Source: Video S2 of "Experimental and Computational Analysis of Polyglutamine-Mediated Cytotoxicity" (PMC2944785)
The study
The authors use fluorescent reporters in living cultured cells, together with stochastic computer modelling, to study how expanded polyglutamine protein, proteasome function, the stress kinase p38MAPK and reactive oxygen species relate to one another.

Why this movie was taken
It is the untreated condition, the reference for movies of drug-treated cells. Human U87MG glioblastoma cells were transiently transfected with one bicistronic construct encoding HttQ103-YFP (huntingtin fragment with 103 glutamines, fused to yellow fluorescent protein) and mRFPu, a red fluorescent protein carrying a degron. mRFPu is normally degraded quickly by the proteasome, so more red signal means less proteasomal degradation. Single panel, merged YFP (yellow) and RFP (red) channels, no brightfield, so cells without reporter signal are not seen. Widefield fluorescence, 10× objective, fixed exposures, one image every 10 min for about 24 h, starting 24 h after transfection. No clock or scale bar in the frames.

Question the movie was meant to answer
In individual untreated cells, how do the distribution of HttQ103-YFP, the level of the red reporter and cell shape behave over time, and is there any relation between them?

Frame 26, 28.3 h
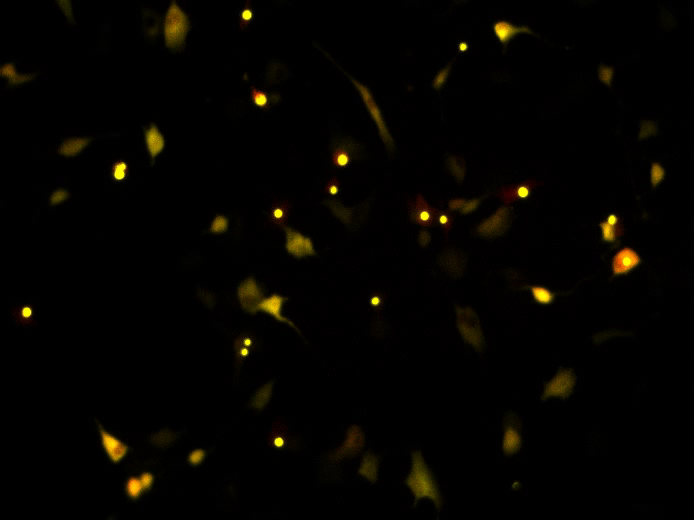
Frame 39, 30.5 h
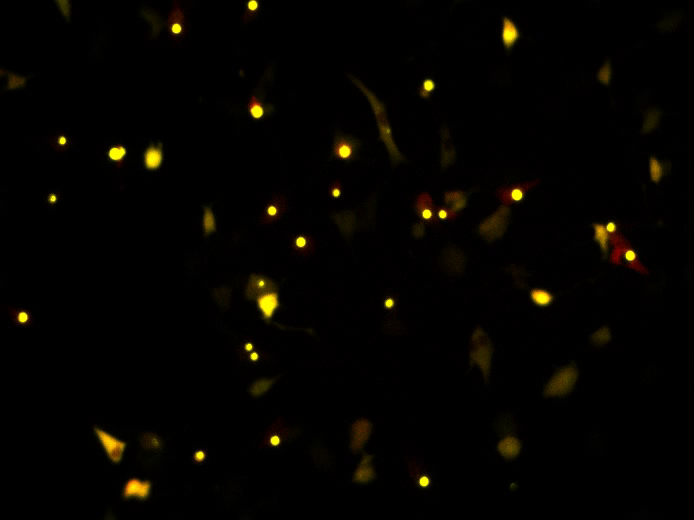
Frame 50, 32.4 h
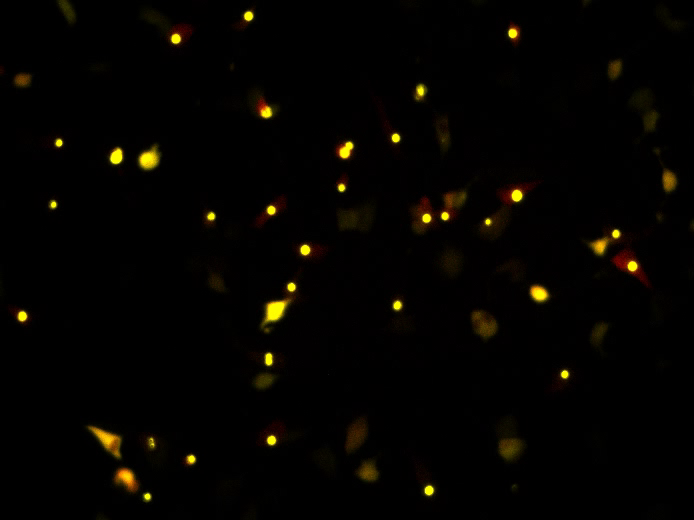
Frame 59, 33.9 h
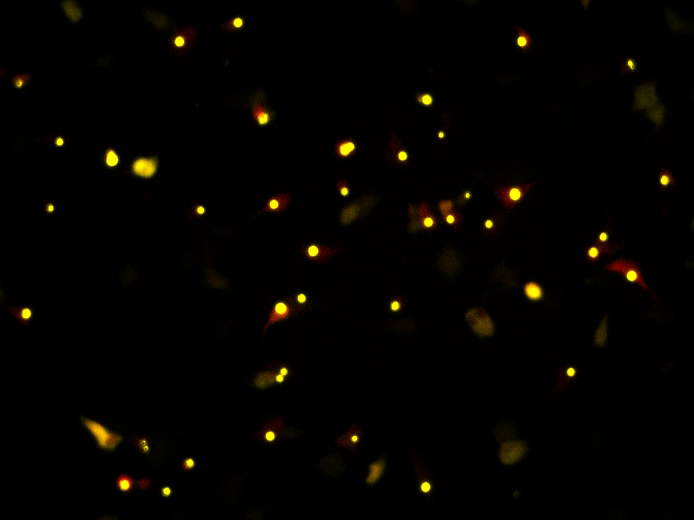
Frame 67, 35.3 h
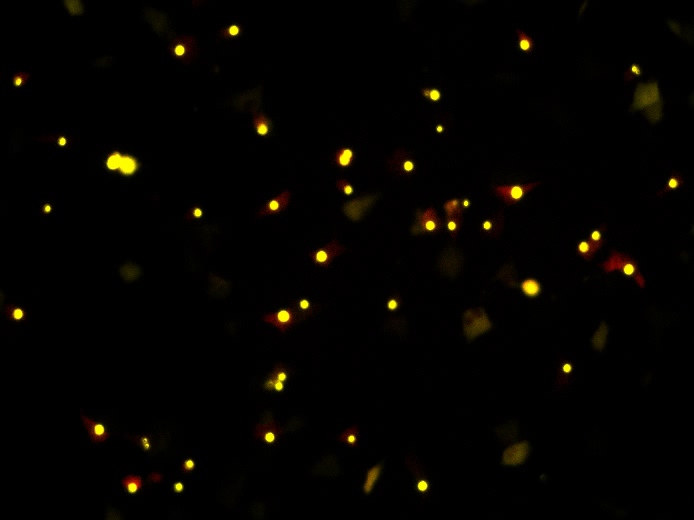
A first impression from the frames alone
Drainage speed seems to depend on soluble huntingtin level, while the waiting time does not. Seen: bright cells lose nearly all diffuse YFP, including that in long processes, within about one frame of a visible focus. Dim or broad cells take about half an hour. The onset of conversion does not follow brightness. Inference: nucleation and growth may be controlled by different variables. Capture by one fixed-size sink would clear dim and bright cells in similar fractional time, so faster clearing in bright cells suggests a sink that enlarges as it captures, fragmentation, secondary nucleation, or a sudden condensation-like transition. Several conversions may be even faster than the frame interval.

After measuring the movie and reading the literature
Brighter cells empty into their inclusion faster
In one movie of untreated cells, those holding more spread-out mutant huntingtin usually packed it into a clump in about ten minutes or less, while faint cells took about twenty; brighter cells also tended to start sooner, contrary to the first reading, and the trend was not established in the three drug-treated movies.

In these glioblastoma cells the change from spread-out huntingtin to an inclusion is abrupt, and its speed differs between cells. The first reader proposed that soluble level sets the emptying speed but not the waiting time. The first half holds in this one movie; the second does not; and three drug-treated movies do not establish either.

The limits come first. No other field gave a significant trend: proteasome inhibitor has the same sign (15 cells, -0.42, p=0.12), BSO too few cells, and the p38 inhibitor the opposite sign with a bright slow cell. An uncurated focus-first pass here showed no duration trend. My 25 events were picked with durations in view.

With that said, 7 of 8 bright cells emptied in 12.5 minutes or less, against 1 of 17 dimmer ones. Time falls with level (rho -0.79), also without the cited bright cells (-0.72) and after allowing for area (-0.76). A fixed rule, applied without picking by eye, kept 16 cells and the trend (-0.63, p=0.009). The red reporter stays, so cells have not simply moved. Clipping and sampling do not create it in simulation.

What makes a rich cell empty faster is inferred. A fixed sink clears all cells in equal fractional time, exponentially. Here the fall is more symmetric, depends on level, and the final inclusion scales with load (rho 0.82), which favours a sink that grows. The slope, -0.55, matches surface-limited growth (-0.53) or autocatalysis (-0.57) better than diffusion-limited growth (-0.29), yet the shape exceeds all four models. Sudden condensation stays open for the fastest cells. Mechanism is untested: there is no bleaching, fast imaging or calibrated concentration, and widefield level mixes concentration with thickness.

The waiting time is not free of level. Converters alone show little relation, but among all diffuse cells at risk, those soon to convert were brighter (p=0.04, 0.05, 0.07). Later windows held too few events.

The source paper, in the text passages and Figures 2, 3, 5 and S2 that I opened, counts inclusions and plots mRFPu, not emptying of the diffuse pool. In yeast, inclusion growth rises with cytoplasmic level and surface; whole-signal capture in cells is described by Peskett et al.. What is left is a per-cell, pool-emptying case of a known rule, in one field, needing faster unsaturated imaging.

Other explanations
1) Fixed-size sink: predicts no level dependence and an exponential fall; disfavoured on both in this movie. About 0.05 as sole cause.
2) Fragmentation or secondary nucleation (autocatalytic): predicted slope -0.57, and the closest of the four models on shape; counted within the 0.6, not separable from surface-limited growth.
3) Sudden fluid condensation then hardening: the fastest cells finish within one interval, so it is open for them; untested. About 0.1.
4) Geometry: bright cells are more compact, giving short paths. Area relates to duration at 0.42 and controlling for it leaves -0.76, but thickness is unmeasured. About 0.1.
5) Selection or chance in one field: the rule-based set keeps the trend (16 cells, -0.63) but the uncurated focus-first pass does not (+0.17) and the other movies do not establish it. About 0.15.
6) Onset independent of level (first reader): disfavoured; soon-converting cells are brighter, p=0.04-0.07 in three overlapping cell sets.

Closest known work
Nearest: PMC8368079 (Pei 2021, opened by passages). Yeast mHtt inclusions start above a threshold level, grow faster at higher cytoplasmic level and in proportion to surface area. Same principle; differs in yeast, over hours, with a replenished pool. LEFT AS NEW: only the per-cell relation between starting level and the minutes taken to empty the pool, in one field of human cells.
PMC5971205 (Peskett 2018, opened by passages): "As previously observed", a bright aggregate grows rapidly and sequesters the entire fluorescence signal; dim liquid-like assemblies can precede it. The abrupt emptying is therefore known; no clearance time against level in the passages read.
PMC3011017 (opened by passages): soluble mHtt mobile, inclusions stable; no such kinetics in the passages read.
PMC10624427, PMC6322900: abstract openings only, not opened.

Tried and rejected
Focus-first automatic detection in four movies: main rho +0.17; S4 -0.23, S6 -0.33, none significant for duration. In the main movie it missed most fast bright cells and its slowest entries coincide with long-lived or moving bright cells. First curated pass with a fixed mask: -0.48, kept as a weaker check. Excluded by eye: process-only foci, merging bright cells, round long-lived cells, retractions. Rule-based selection: kept as a check; in S6 it accepted two bright slow events (levels 63 and 74; 26 and 17 min) that by eye are not clear conversions. S1 rejected as replicate. Converter-only onset correlation replaced by the at-risk comparison.

